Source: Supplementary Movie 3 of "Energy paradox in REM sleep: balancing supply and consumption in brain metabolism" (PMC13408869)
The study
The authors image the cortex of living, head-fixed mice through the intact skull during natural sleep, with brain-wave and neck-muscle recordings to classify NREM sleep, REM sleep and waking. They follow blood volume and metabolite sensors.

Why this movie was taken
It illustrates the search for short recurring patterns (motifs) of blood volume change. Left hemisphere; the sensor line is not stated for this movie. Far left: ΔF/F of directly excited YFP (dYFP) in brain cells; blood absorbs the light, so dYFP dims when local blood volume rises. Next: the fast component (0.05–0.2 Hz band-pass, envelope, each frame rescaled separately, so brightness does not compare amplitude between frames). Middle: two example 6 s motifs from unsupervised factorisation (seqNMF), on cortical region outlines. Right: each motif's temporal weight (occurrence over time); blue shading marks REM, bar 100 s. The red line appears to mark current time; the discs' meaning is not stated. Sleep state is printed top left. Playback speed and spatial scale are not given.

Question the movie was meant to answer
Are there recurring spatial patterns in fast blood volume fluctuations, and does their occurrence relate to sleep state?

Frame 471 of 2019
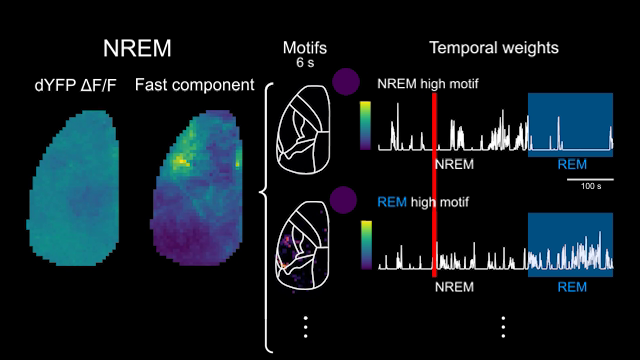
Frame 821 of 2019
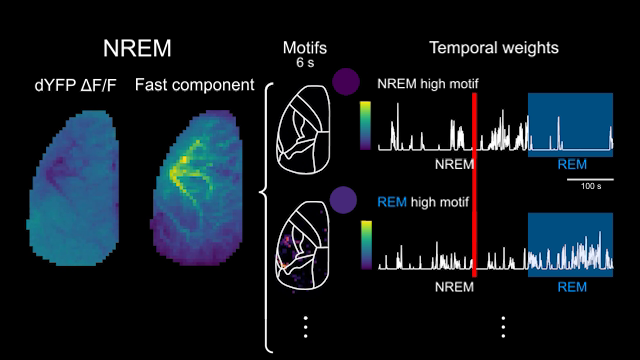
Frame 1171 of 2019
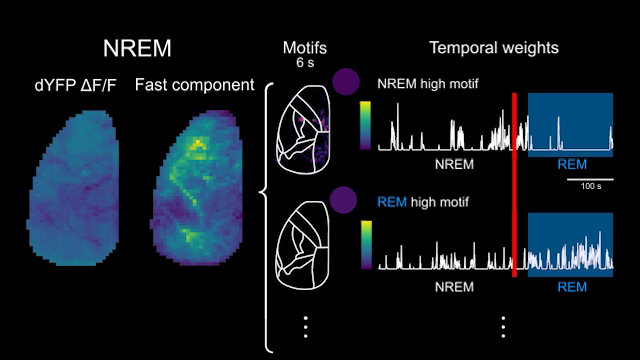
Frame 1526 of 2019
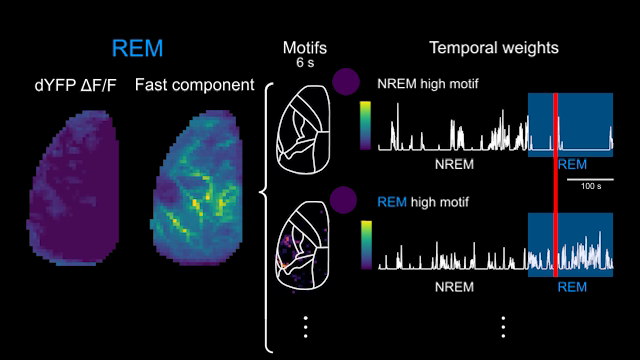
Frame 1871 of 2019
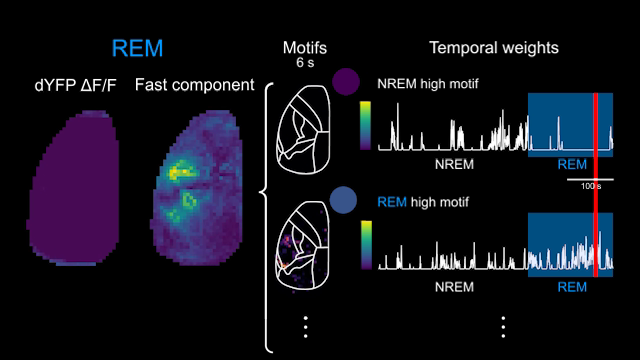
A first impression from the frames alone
A large posterior filling surge rebounds within seconds, then leaves a new, fuller baseline. Seen: dYFP is even at mid-scale at frame 1094. It drops to the scale floor across posterior cortex at about 277 s, regains most of the loss in about 4 s, then stays at about half its earlier level with dark vessel-like lines (1152, 1171). Ordinary NREM swings earlier in the record returned to the old level. Inference: this looks like a step between two vascular states with a transient overshoot, perhaps a first or failed REM attempt. Theta strengthening in Supplementary Movie 2 at about the recovery supports that reading. A brief noradrenaline dip and rebound is an alternative.

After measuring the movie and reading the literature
Brief blood surge at known pre-REM step
In one mouse recording, 20-42 s before REM sleep, the back of the cortex briefly filled with blood, partly emptied within seconds and settled at a fuller level; the lasting step is the pre-REM rise the paper already reports, and the brief surge seems to appear, without comment, in one of its plots.

What cannot be decided comes first. The colour scale clips the surge, only one such event exists, and no noradrenaline, pulse or pressure was recorded. So its true size, its cause and its link to the step are untested.

The event itself is real: 1 event in 1 recording. Posterior dYFP, averaging 113 and never below 69 in earlier NREM, fell to 15 at frame 1121 (280 s), recovered to 92-97 in 2-4 s, then settled at 50-55. Darkening spreads over several frames with vessel-like lines. None of nine earlier posterior dips left a step.

The timing needs correcting. Movie 2 is the same recording (r = 0.999) but starts REM at frame 1201, against 1289 here. At 4 Hz the lead is 20 s or 42 s.

The step is the paper's pre-REM period: blood volume and theta rise together about 50 s before REM (Figs 3a and 7). It recurs as a gradual rise in 3 of 3 independent recordings. In Movie 2's spectrogram theta rises at the surge and stays high, while delta is high just before it and falls only after 300 s. That argues against a failed REM attempt and for one entry through a mixed state. EMG is quiet.

Is the surge part of the step? The full pattern appears in 0 of 3 independent recordings, two of them weak tests. The 10 s means slope down before the trough. Movie 2's fast panel shows an equally low posterior minimum at frame 721, with no step after it. This favours a strong vasomotor swing riding on the known slow step, about 65%.

Three measurements weaken that. Both fast-panel minima are 81% clipped, so their equality may be false. With the slow part removed, the surge is the largest fast excursion of the record, -52 against -34 for the next, though step leakage may add to it. And Movie 1's step-free surge (frame 848, to 15) is mostly slow, so it is an imperfect control. A true overshoot therefore keeps about 25%.

Fig. 5a appears to plot this event: a sharp dip about 50 s before REM opening a lower plateau, with the largest envelope peak of the trace. It is not discussed. Dilation from intermediate sleep onward and posterior cortical activation in the 20 s before REM were already known. What is left as new is a rebound lasting seconds, seen once.

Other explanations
A) One transition with a true vascular overshoot: about 25%. For: same onset and region; largest fast residual of the record; delta and theta high just before and at it. Against: 0 of 3 other recordings show the full pattern; 10 s means slope down before the trough.
b) First or failed REM attempt: about 5%. For: theta rises at the surge. Against: theta stays high from 281 s on and Movie 2 labels REM 20 s later: one continuous entry.
c) Noradrenaline dip and rebound, or arterial pressure: untestable, nothing recorded; it would be a mechanism under either reading, not an alternative to it.
d) Movement or microarousal: about 3%. No EMG deflection visible at the surge, while other NREM blips are visible in the same strip (strip resolution about 1.3 s per pixel).
e) Artefact: about 2% for existence; clipping does make the surge look flatter and more complete.

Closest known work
Nearest: PMC13408869 (source, opened): same pre-REM step with theta; surge apparently plotted, not described.
PMC9941497 (opened): arterial dilation starts in intermediate sleep and peaks in REM; same staged dilation by two-photon; no hemisphere-wide overshoot in the passages read.
PMC9653484 (opened): occipital/RSC calcium activity rises in the 20 s before REM and recurs in NREM; same place and time, neural not vascular.
PMC7758068 (opened): NREM dilation rises further into REM over about a minute; averages.
PMC6299136 (opened): vascular surges, mean 9.6 s, after theta/gamma, but within REM, in rats.
PMC13270127 (abstract only): infraslow component increases before REM.
Left as new: only the rebound within seconds at the step's front, in one event.

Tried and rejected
Movie 2 as a repeat: same recording. Movie 2's bar as time base: conflicts with 4 Hz. Movement: quiet EMG. Splice: gradual darkening. Failed REM attempt: theta persists. My earlier claim that the surge was an ordinary-sized fast swing: narrowed, since its fast residual is the largest in the record. Movie 1's frame-848 surge as a like-for-like control: narrowed, it is slower. REM-label detection failed in checks and was redone in 21 and 28. Not done: digitising Fig. 5a against the movie.

